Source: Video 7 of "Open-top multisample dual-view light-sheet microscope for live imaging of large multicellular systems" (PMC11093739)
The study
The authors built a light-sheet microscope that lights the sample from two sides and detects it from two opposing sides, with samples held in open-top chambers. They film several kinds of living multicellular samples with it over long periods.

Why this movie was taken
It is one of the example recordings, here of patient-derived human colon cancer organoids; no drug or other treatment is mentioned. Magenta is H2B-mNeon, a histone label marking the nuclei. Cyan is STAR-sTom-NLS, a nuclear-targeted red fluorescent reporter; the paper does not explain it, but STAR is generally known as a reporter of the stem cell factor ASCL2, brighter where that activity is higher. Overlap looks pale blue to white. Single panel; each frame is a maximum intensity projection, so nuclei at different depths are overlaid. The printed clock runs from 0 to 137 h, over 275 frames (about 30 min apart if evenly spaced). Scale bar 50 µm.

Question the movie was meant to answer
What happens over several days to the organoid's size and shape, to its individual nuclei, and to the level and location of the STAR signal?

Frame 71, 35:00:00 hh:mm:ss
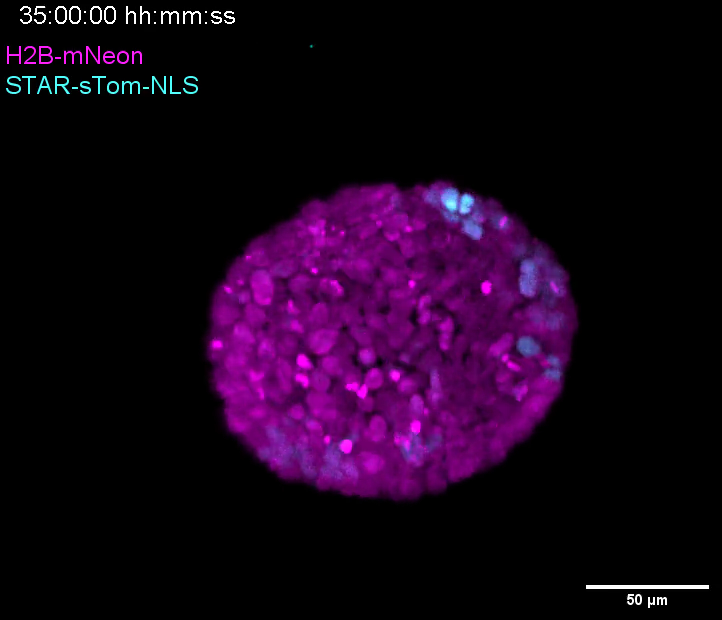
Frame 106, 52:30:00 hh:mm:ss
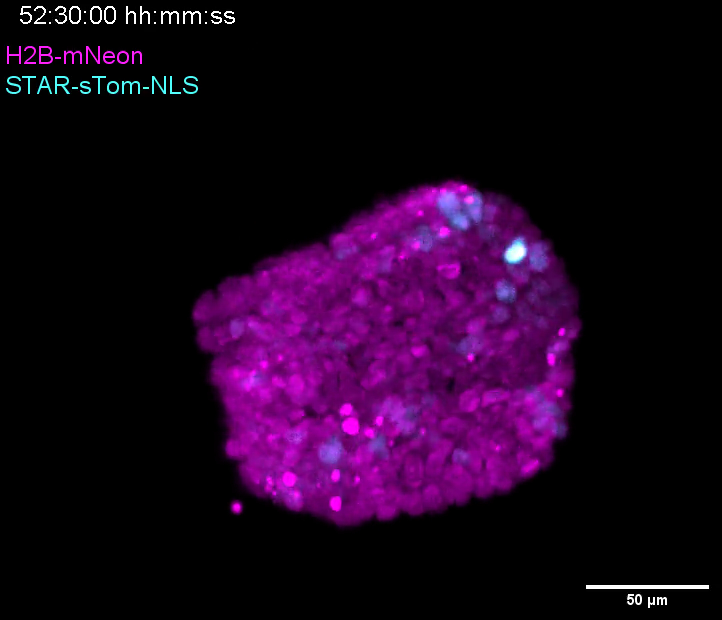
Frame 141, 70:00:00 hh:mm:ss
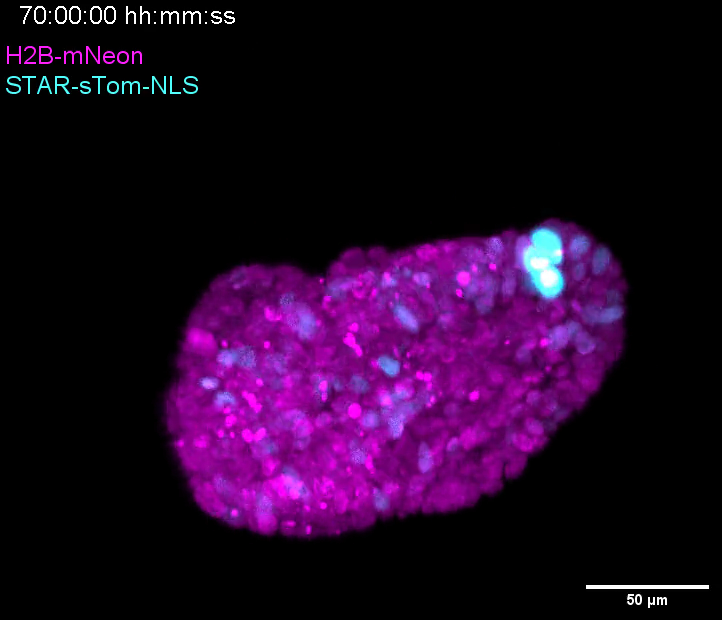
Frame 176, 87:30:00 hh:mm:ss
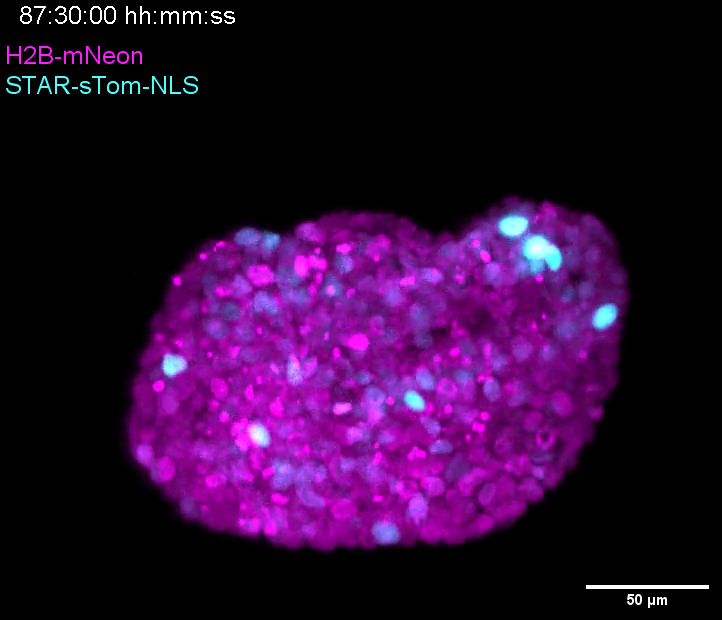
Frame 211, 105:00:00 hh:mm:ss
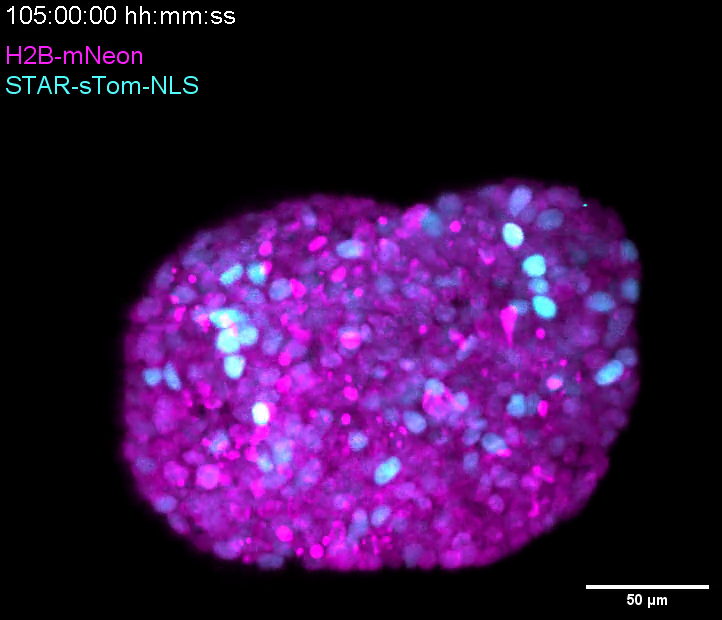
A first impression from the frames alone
A change from smooth expanding ball to folded mass accompanies the return of STAR. Seen: the ball expands with dark gaps between central nuclei until about 46 h. Area growth then stalls, the outline becomes angular, the narrow axis shrinks between 53 and 57.5 h, and the projection looks denser. Weak STAR appears in many nuclei over the following hours, and the first isolated STAR rises (46 to 49 h) fall inside the angular phase. Inference: loss of lumen pressure or folding could raise cell crowding and curvature and favour ASCL2 activity, or stem-like activity could drive the shape change. A lumen is not resolved, and a tilt could bring different nuclei into view.

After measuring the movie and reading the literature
Tumour organoid reshapes as stem-cell signal returns
In the one colon cancer organoid filmed with a stem-cell reporter, growth in outline paused at about 42 hours and the ball squeezed into an elongated, notched shape at 53 to 58 hours, around when the faded reporter began to return, but one organoid seen in flat projection cannot show whether shape and signal are linked.

The deciding tests could not be run: there are no 3D stacks, no second STAR organoid and no medium-change times. What follows is one organoid and one reshaping event.

The organoid first behaves as an expanding ball. Its outline stops growing at 42.25 h (95% 40.75-43.25), and at 53.5 h a fast reshaping begins: over about four hours the narrow axis falls from 329 to 267 px while the long axis lengthens from about 400 to 470-480 px, and a notch forms at the upper left. Area dips only about 7%, so this is an anisotropic deformation rather than simple shrinkage. Internal texture is compressed in plane, which argues against pure tilt, but the flow match is moderate, the image jumps at 57.0 h, and the axes alone allow a volume change from about -21% to +17%. Dark gaps fade from about 35 h; nuclei per projected area do not rise.

STAR falls more than sixfold to a minimum at 41.5 h and then returns. The broad upturn breaks at 53.5-55.5 h, together with the reshaping. Two of three followed nuclei start earlier, at about 45 h, after the stall but before the fast contraction; the third appears during it, and tracks are not secure. Many neighbours stay dim and magenta does not step at 53.5 h, so the return is unlikely to be a gain effect.

The causal reading is not established. STAR rises for 70 more hours while the organoid re-expands and rounds up, and one earlier irregular phase at 5-10 h came with falling STAR. An irregular outline was therefore not sufficient in that phase; whether reshaping is needed is untested. The 42 h stall could still matter, or age or handling could drive both: Methods state ROCK inhibitor for four days, then medium renewal every 48 h, and a brightness step and a new particle appear at 42.0 h. Similar steps occur without a stall, so this is only a lead.

None of two separable organoids in Video 8 shows the shape event, and no other movie carries STAR. The source paper shows the elongated STAR-bright organoid at 67:30 but does not plot or discuss the transition. A section of a colon cancer organoid shows a thick interior with slits, of unstated time.

Re-emergence of stem-like cells is reported with this same line (PMC7118369), and volume change is tied to shape and stemness in intestinal organoids (PMC11999871). In CRC organoids LGR5 stemness goes with cystic form (PMC9170716), which points the other way. I commit to real, overlapping processes with the link unproven. Measuring 3D geometry and per-nucleus STAR in the other organoids imaged (7 and 8 in two experiments) would decide.

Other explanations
A. Shape change or lost lumen pressure promotes STAR (about 13%). For: two coincident pairs of break times, loss of gaps, and intestinal-organoid work cited in PMC11999871 that inflation reduces stemness. Against: 2 of 3 nuclei precede the fast contraction; STAR continues through re-rounding; one early irregular phase without a STAR rise; no lumen resolved. A slower response to the 42 h stall is not excluded.
B. Returning STAR-high cells drive the reshaping (about 5%). For: 2 of 3 nuclei rise at 45-50 h, before 53.5 h. Against: very few cells; circularity already falling from about 31 h and area stalled at 42 h, with STAR at its minimum.
C. A shared outside cause, such as medium renewal or ROCK-inhibitor withdrawal, or organoid age (about 15%). For: Methods state ROCK inhibitor for the first 4 days, then renewal every 48 h without it; at 42.0 h a magenta step and a new particle coincide with the stall. Against: no intervention times are given; 2 similar steps (9.5, 66.5 h) have no stall; the particle could be a shed cell; circularity falls from 31 h.
D. Mostly tilt, rotation or changed visibility (about 7%). For: area nearly conserved while one axis lengthens and the other shortens; coherent flow at 106-110; the position jump at 57.0 h. From the axes alone volume could change from -21% (prolate), through -2.5% (depth constant), to +17% (oblate). Against: in-plane strain of internal texture, a new concave notch, and STAR nuclei that brighten while many neighbours do not. Tilt cannot be excluded as a part, notably for the central nucleus.

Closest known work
Nearest opened: PMC7118369, same P19bT H2B-mNeonGreen / STAR-sTomato-NLS line; stem-like cells appear in organoids seeded by Lgr5-negative cells without stem-cell-inducing factors. Same: re-emergence of stem-like cells. Differs: the passages read give no shape timing. Left as new: only the time alignment of the return with a growth stall and reshaping, in one organoid.
PMC11999871 (opened): in mouse intestinal organoids lumen deflation contributes to crypt budding; it cites loss of stemness on inflation. Same: volume change tied to shape and stem state. Differs: normal mouse tissue, not CRC or STAR.
PMC8419000 (Tallapragada 2021, inflation-collapse dynamics; could not be opened; title known from the reference list): probably the nearest idea, a lead only, so novelty against it is unchecked.
PMC9170716 (opened): in human CRC organoids LGR5 stemness goes with CYSTIC rather than solid architecture, opposite in sign to 'collapse favours stemness'; across lines and drugs, not in time.
PMC7757012 (opened): STAR protocol; STAR described as suited to time-lapse of plasticity. No shape link seen.

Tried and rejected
Duplicate or spliced frames: none. Gain change as cause of the STAR rise: not supported at 53.5 h, because magenta does not step and many neighbours stay dim; steps do exist at 42, 57 and 116 h. Rising nuclear density: not found in counts. A first optical-flow run gave no output and was replaced. Video 11 as a deflation benchmark: NaCl contraction there was only a few percent and the organoids were already budded, so it was not used. Literature searches for CRC-organoid collapse timed against a stem reporter returned nothing direct. Not possible: 3D volume, lumen segmentation, medium-change times.

